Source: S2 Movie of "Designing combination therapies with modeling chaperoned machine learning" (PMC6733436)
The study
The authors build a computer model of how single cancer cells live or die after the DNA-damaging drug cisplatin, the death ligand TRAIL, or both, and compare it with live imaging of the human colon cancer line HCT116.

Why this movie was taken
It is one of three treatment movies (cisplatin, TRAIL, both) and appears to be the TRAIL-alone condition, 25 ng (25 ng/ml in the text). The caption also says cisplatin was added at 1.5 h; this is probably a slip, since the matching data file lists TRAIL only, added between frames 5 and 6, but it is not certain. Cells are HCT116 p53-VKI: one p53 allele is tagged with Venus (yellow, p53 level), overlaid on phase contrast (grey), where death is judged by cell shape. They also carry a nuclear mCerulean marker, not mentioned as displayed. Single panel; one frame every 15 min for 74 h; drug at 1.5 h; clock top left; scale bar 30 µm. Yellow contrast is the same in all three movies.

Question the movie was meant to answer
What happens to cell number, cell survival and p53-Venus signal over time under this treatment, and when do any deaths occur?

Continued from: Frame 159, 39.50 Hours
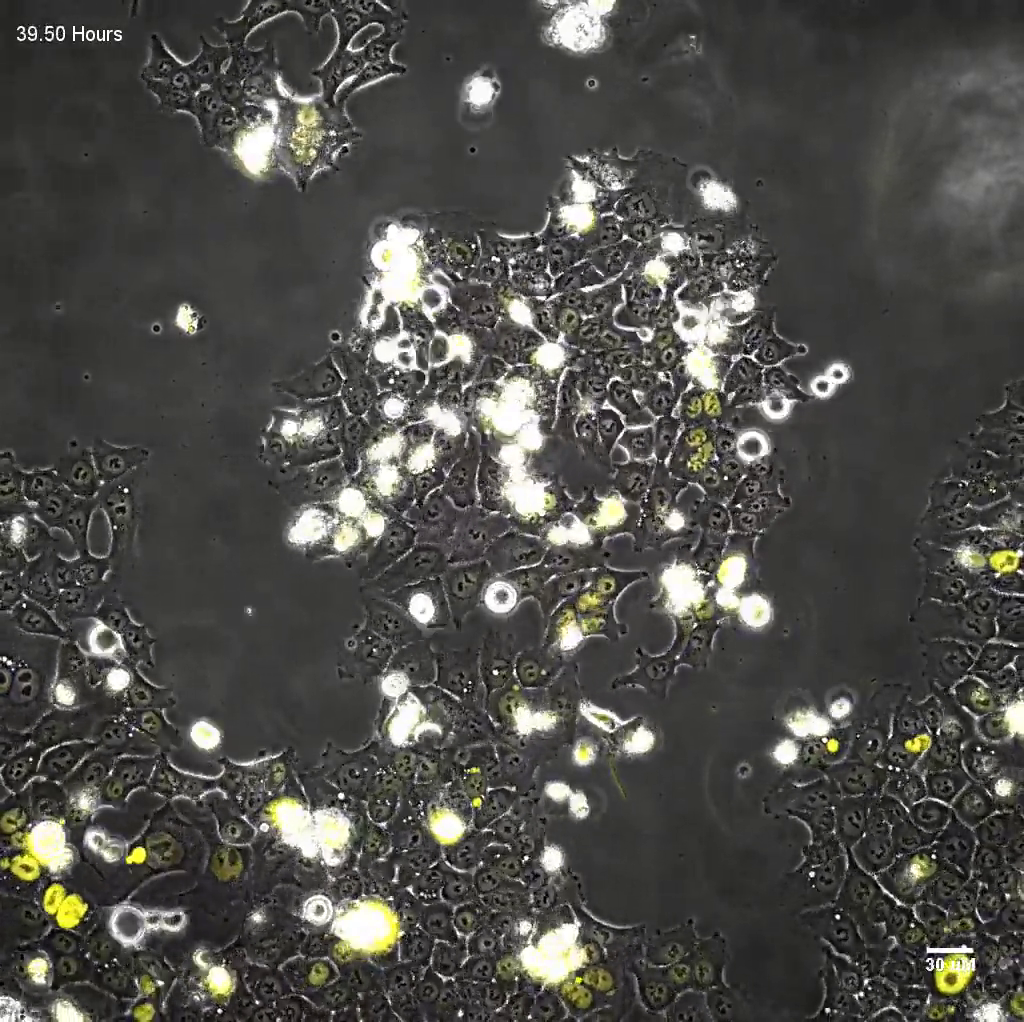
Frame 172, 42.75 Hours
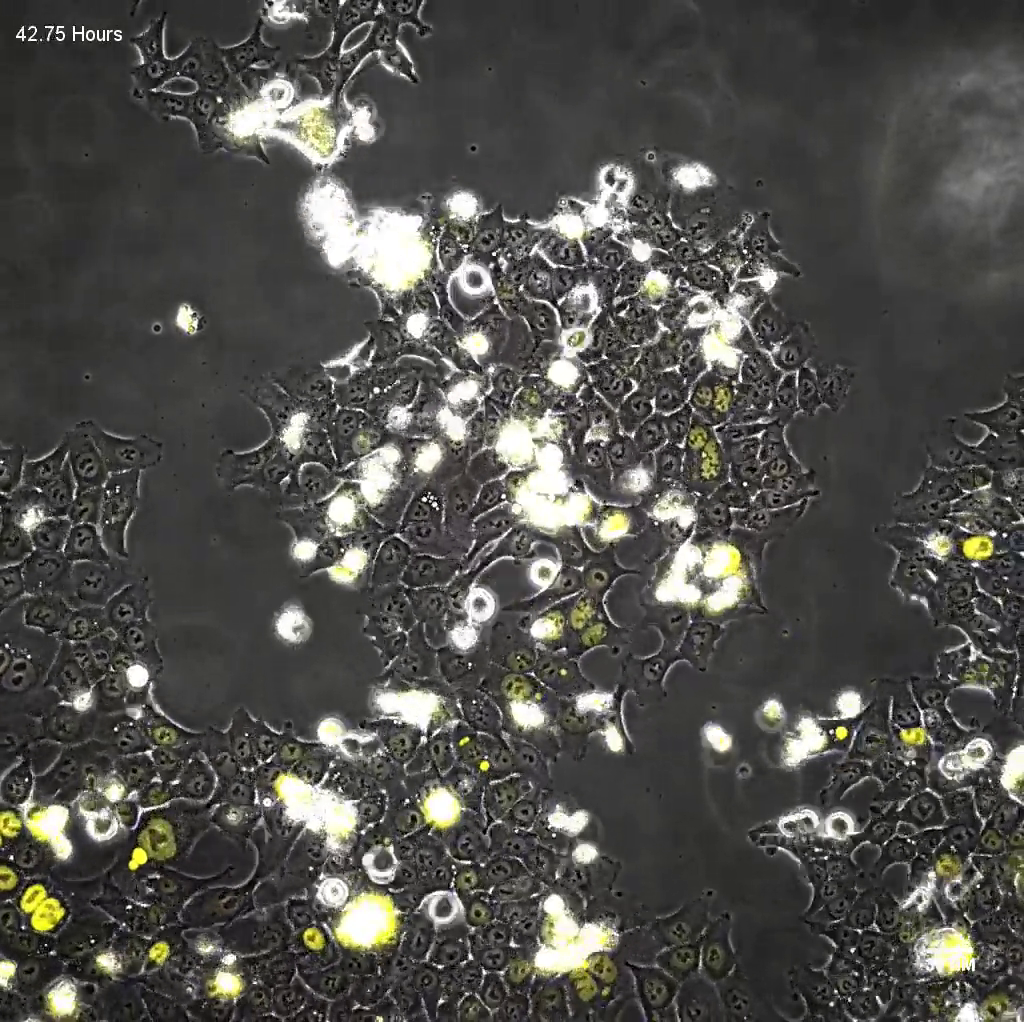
Division and respreading remain the main drivers of growth. Just left of the multinucleate pair in the upper island, a cell is a smooth ball at 40.0 h, two-lobed at 40.25–40.5 h and flattening by 41.0 h, a mitosis of normal speed well after TRAIL. The doublet at the outer right edge flattens too, extending the sheet, and the gap in the island's middle largely fills. Much of the dead mass at its upper left is not new death: a floating clump docks there by 42.75 h.

Some death probably continues. In the upper part of that island, a body that rounds by 40.0 h stays granular to about 41.75 h and then is gone, probably a dying cell. Nearby, another cell balls up at 41.25 h and is two-lobed at 42.0 h, but by 42.75 h the pair is vesiculated rather than flat. In the lower central island, the second long-rounded ball has still not flattened after five hours.

Both multinucleate p53-positive masses persist. The lower now seems to have its own border, favouring two daughters over failed cytokinesis. The top island's multinucleate cell retracts and its p53-Venus becomes compact; it may be entering mitosis or dying. The right-hand island's p53-bright nucleus does not change, and most nuclei remain dim.

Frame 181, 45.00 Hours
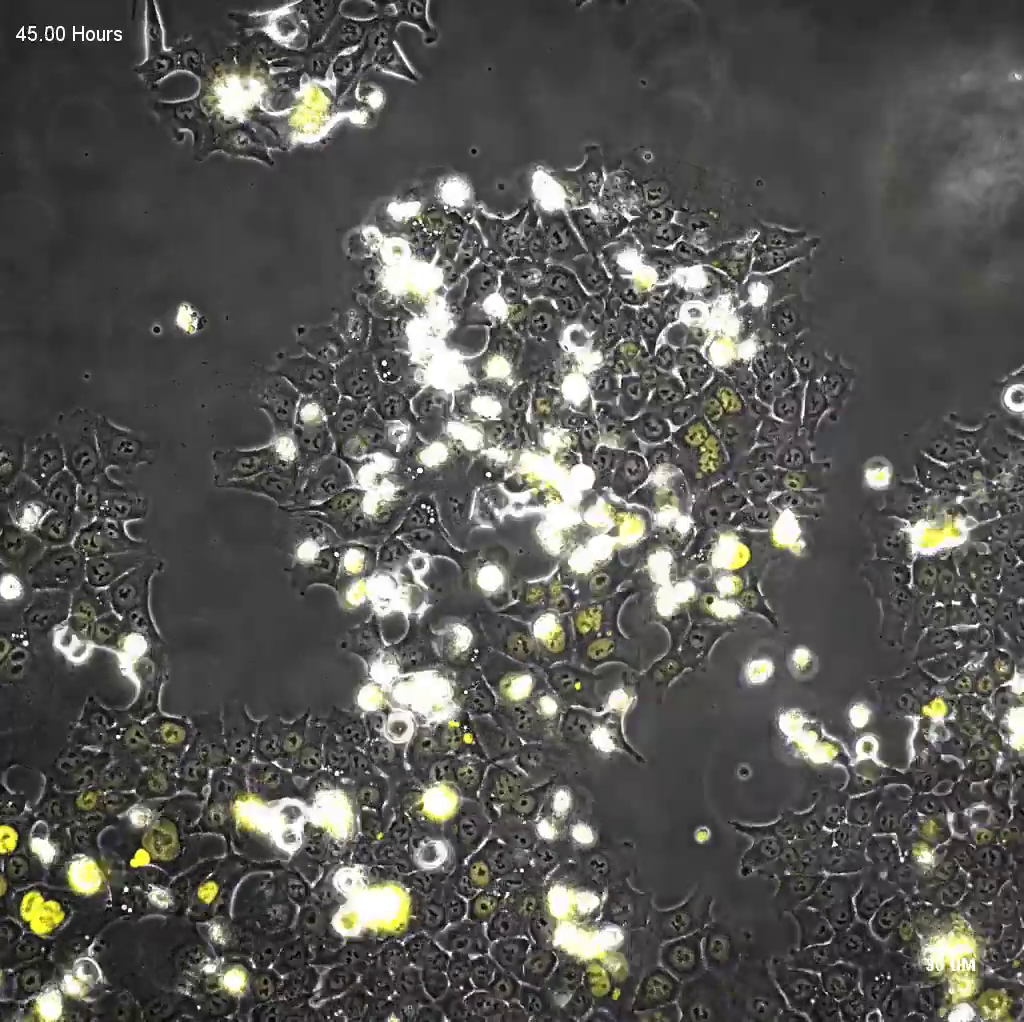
Proliferation continues almost two days after treatment. At the upper island's left edge, a cell is round at 44.0 h, two-lobed at 44.25 h and flattening soon after. Another in the middle is a doublet at 44.25 h and has begun spreading irregularly by 45.0 h, while retracting neighbours reopen the gap around it. The rounded pair at the lower right island's margin flattens into the sheet, probably after division, so survivors still adhere and complete mitosis.

The bright column now over the upper island's left side is not a burst of apoptosis: the docked dead mass breaks up and slides inward. The vesiculated pair in the upper island loses its refractile rim by about 43.5 h, and flat cell outlines occupy its place by about 44 h, so late respreading is more likely than lysis. The long-rounded ball in the lower central island fares worse: after more than five hours it swells, turns granular and is ragged by 44.75 h, a probable death.

In the right-hand island, a p53-bright nucleus stays compact until 43.75 h. Its p53-Venus then spreads through the cell, which balls up by 44.25 h and elongates by 45.0 h; mitosis is likely, but its outcome is open. The top island's multinucleate cell stays contracted, undecided. Most nuclei remain dim.

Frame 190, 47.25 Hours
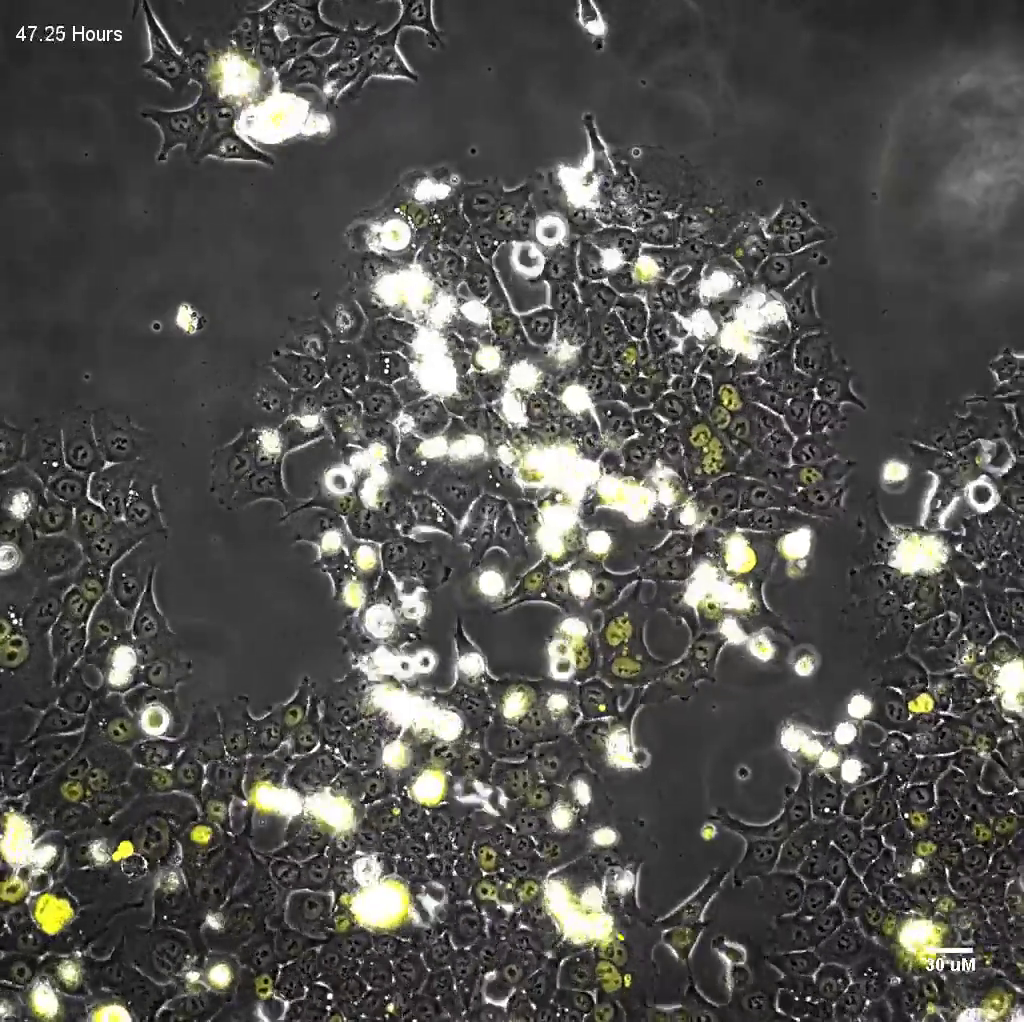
Surviving cells now divide often enough to keep the islands growing, while two unusual p53-positive cells probably die. Beside the multinucleate pair in the upper island, a cell is round at 45.75 h, paired at 46.0 h and nearly flat by 47.0 h. Other rounded cells in the central and bottom islands also pair and flatten within about an hour, so mitotic exit usually remains brisk. It does not always end well: at the right-hand island's margin, a pair left by a cell that split around 44.5 h does not spread, and shrinks into two refractile bodies by 46.0 h. In the lower central island, a cell with modest p53-Venus rounds by 47.0 h and is two-lobed at 47.25 h, so this p53 level does not block mitotic entry. Its retraction, not evident death, probably opened the adjacent gap.

The top island's long-contracted multinucleate cell keeps outlined p53-positive nuclei until 46.0 h, then collapses into a bright, irregular mass within 15 minutes, so apoptosis is more likely than mitosis. The right-hand island's p53-bright cell also ends among ragged bodies, so the mitosis I favoured may have failed, though overlap hides its fate. Both multinucleate cells in the upper island survive flat, and most nuclei remain dim: no general p53 response accompanies this continuing turnover.

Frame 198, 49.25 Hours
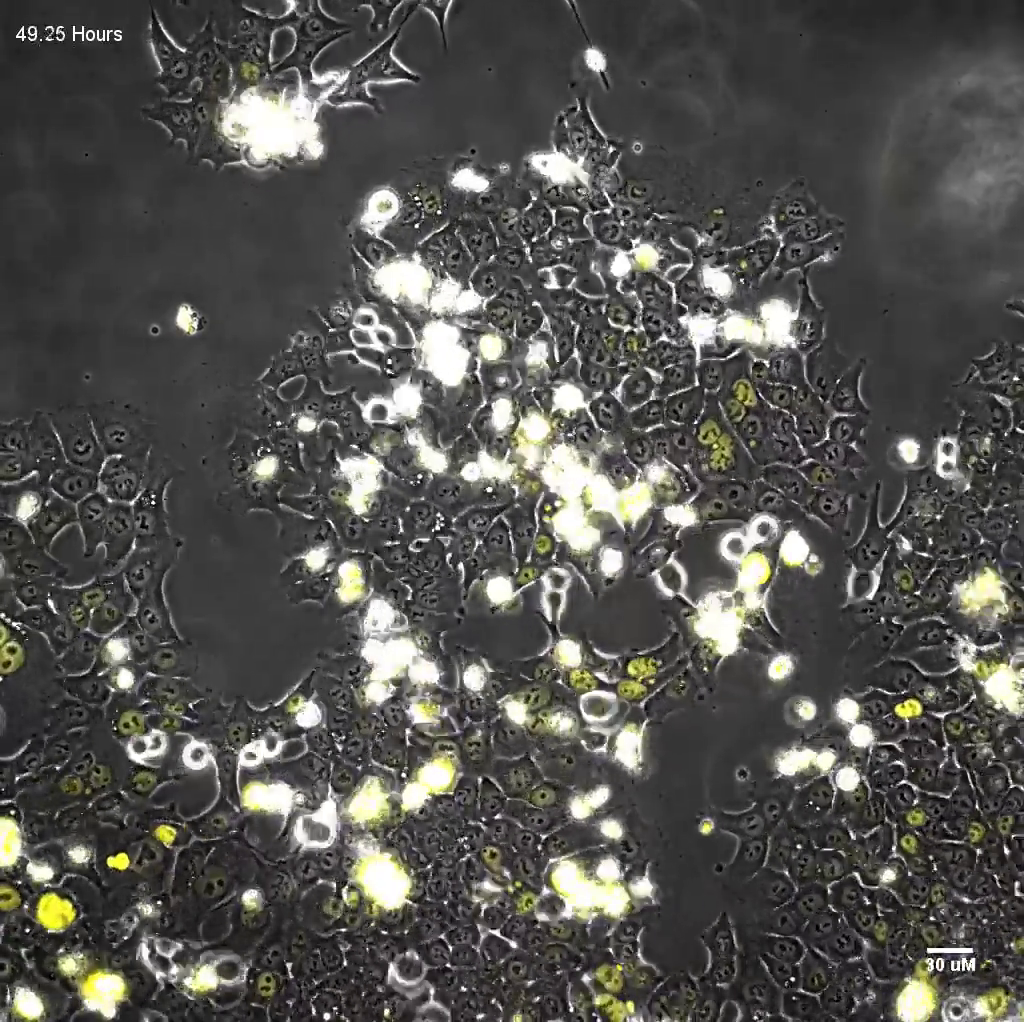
Division dominates this interval, and rapid mitotic exit suggests the survivors are no longer held back by TRAIL. In the lower central island, a cell at the edge of the gap is round at 48.0 h, two-lobed at 48.25 h and flattening by 48.5 h. In the bridge between gaps, another balls up by 49.0 h and is a doublet at 49.25 h. Several more cells have rounded or paired along the lower-left island's upper margin.

These divisions also explain retraction. As dividing cells loosen their hold, neighbours pull back: the lower central gap widens and its large p53-positive nuclei shift into a strip along the lower edge. The open channel beside the right-hand island extends downward once stretched bridging cells have rounded, divided and withdrawn. In the upper island, by contrast, two rounded cells respread and close their gap.

I can follow no clear new apoptosis; the top island's dead masses merely merge. The multinucleate pair stays flat, and most nuclei remain p53-dim.

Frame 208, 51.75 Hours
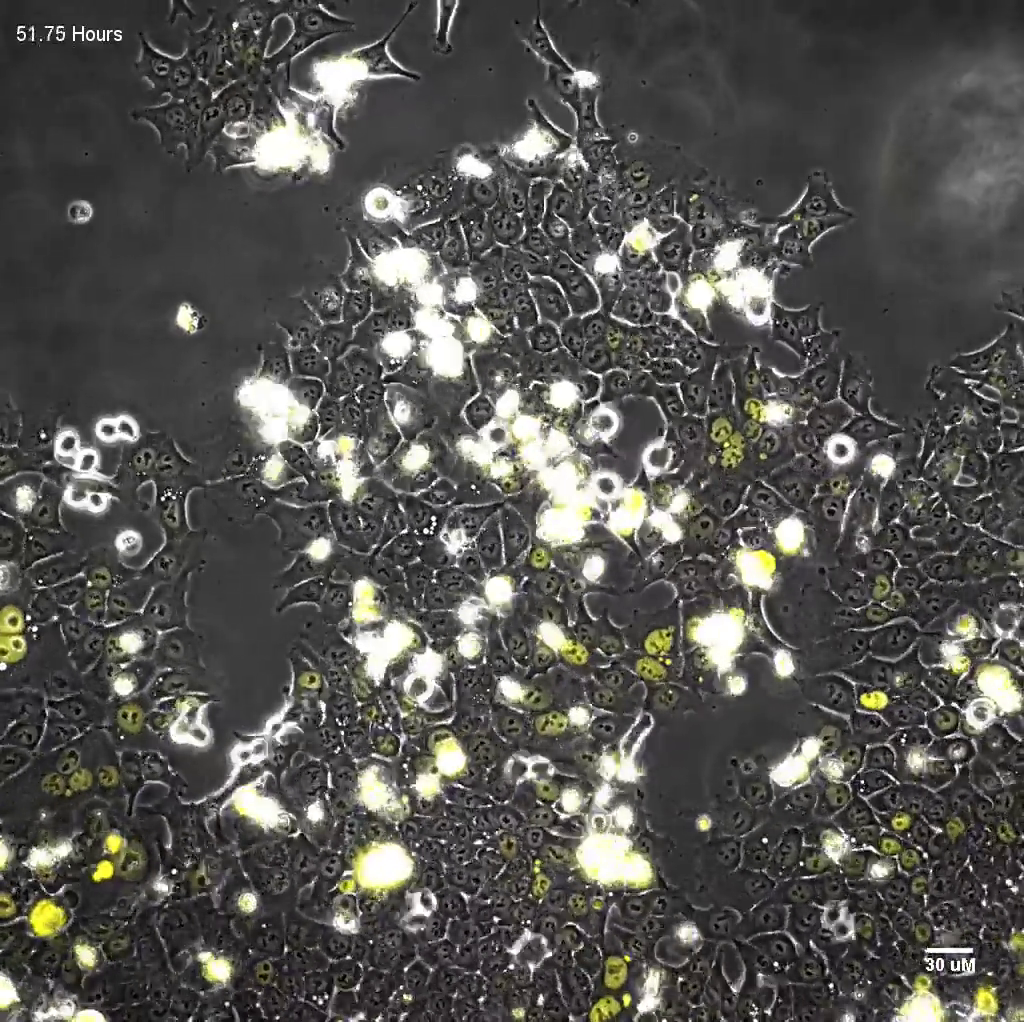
The survivors are dividing in local bursts, and their daughters respread quickly enough to close gaps as well as open them. In the upper island, two cells are round at 49.75 h, paired by 50.0 h and flat by about 50.5 h. A cell at the right of the lower central gap is a doublet at 49.75 h and spreading by 50.0 h; with its neighbours it fills much of that gap, supporting retraction rather than cell loss. Flat cells also spread across the upper part of the channel, nearly joining the upper and right-hand islands.

Along the lower-left island's top edge, several cells ball up around 51.25 h and most are doublets by 51.75 h. Three rounded cells beside the multinucleate pair similarly open a new gap; their fate is undecided.

The bright mass newly at the upper island's left edge floated in. One granular body in that island, present from about 50.0 h and never flattening, may be a fresh death. The multinucleate pair stays flat, and most nuclei remain p53-dim.

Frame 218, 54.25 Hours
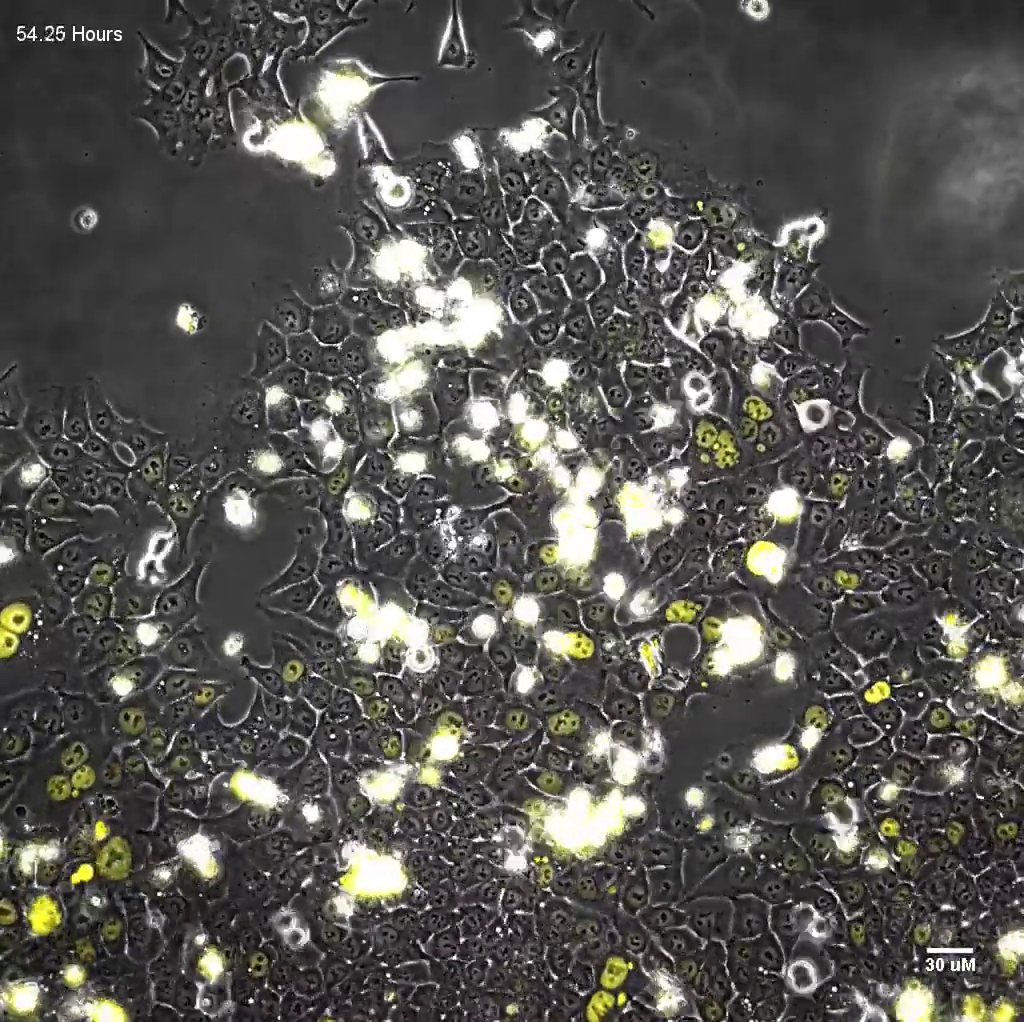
The survivors are still dividing quickly, and their daughters are rebuilding a nearly continuous sheet. The rounded cells beside the multinucleate pair are probably mitotic: two are doublets by 52.25 h and flattening within half an hour, and their gap closes by about 53.5 h, though dead bodies hide the third. The doublets along the lower-left island's top edge also flatten by about 52.75 h, and that island now meets the upper island above the left-hand gap. New divisions follow: cells beside the multinucleate pair and at the upper island's right edge are round at 53.75 h and doublets by 54.25 h.

In the lower central island, one of two adjacent p53-positive nuclei becomes fragmented and its cell contracts from about 53.5 h, opening a hole beside it. Apoptosis seems more likely than mitosis, but its neighbour stays flat. The multinucleate pair survives, and most nuclei remain p53-dim. The mass leaving the upper island's left edge is drifting debris, not clearance of local deaths.

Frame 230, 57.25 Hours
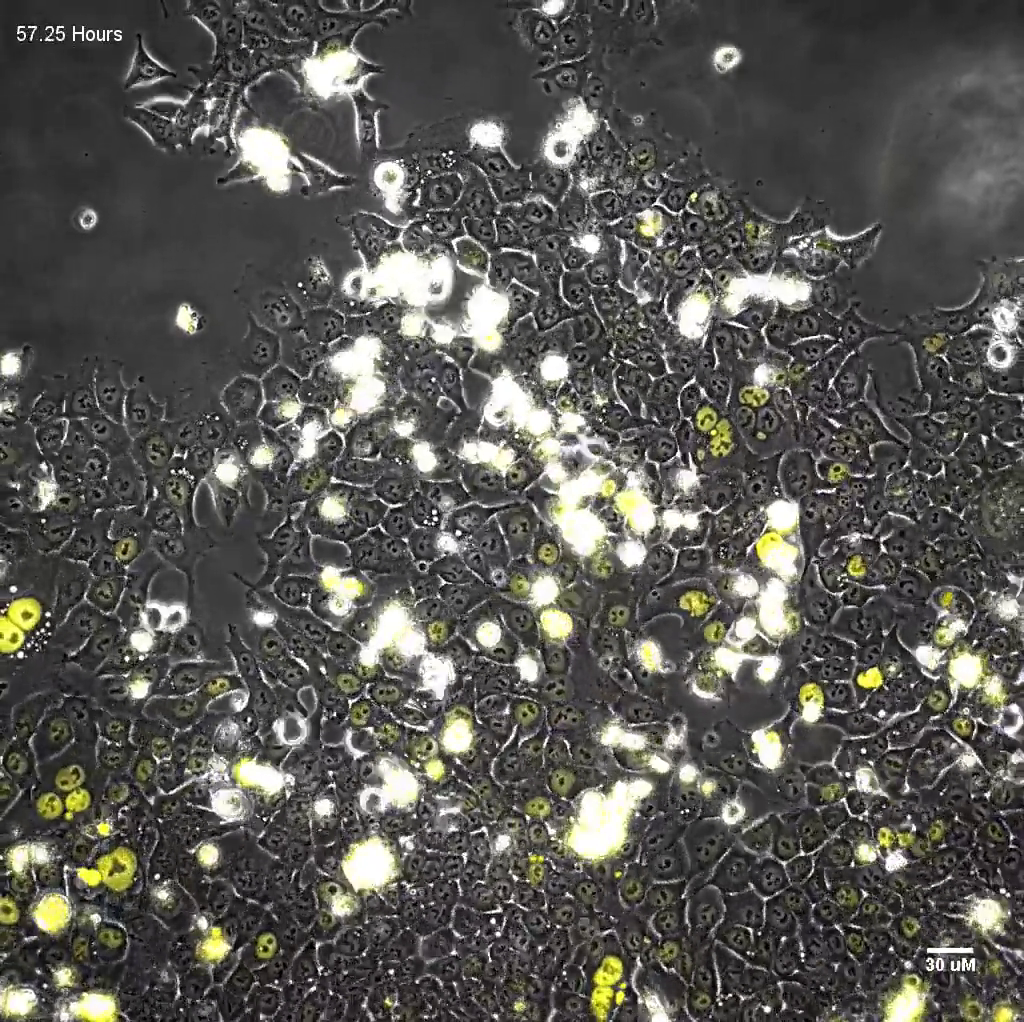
Division still sets the pace, now mainly inside the upper island, while I can follow only one probable death to its end. The doublets beside the multinucleate pair and at the island's right edge flatten within about an hour, and the latter extends pointed protrusions onto open substrate. Farther inside, one cell is round at 55.75 h and paired by 56.25 h; its neighbour follows slightly later, and both are flat by 57.25 h. Another division beside the dead masses opens a gap that begins to close once its daughters spread, and the left-hand gap also narrows.

In the lower central island, the cell with the fragmented p53-positive nucleus is now a compact bright body, strengthening the case for apoptosis, while its p53-positive neighbour stays flat. Cells in the top island pull apart into spindly shapes but remain attached, so this is probably loss of adhesion or migration rather than death. The multinucleate pair survives and most nuclei remain p53-dim. Shifting dead masses may hide further deaths.

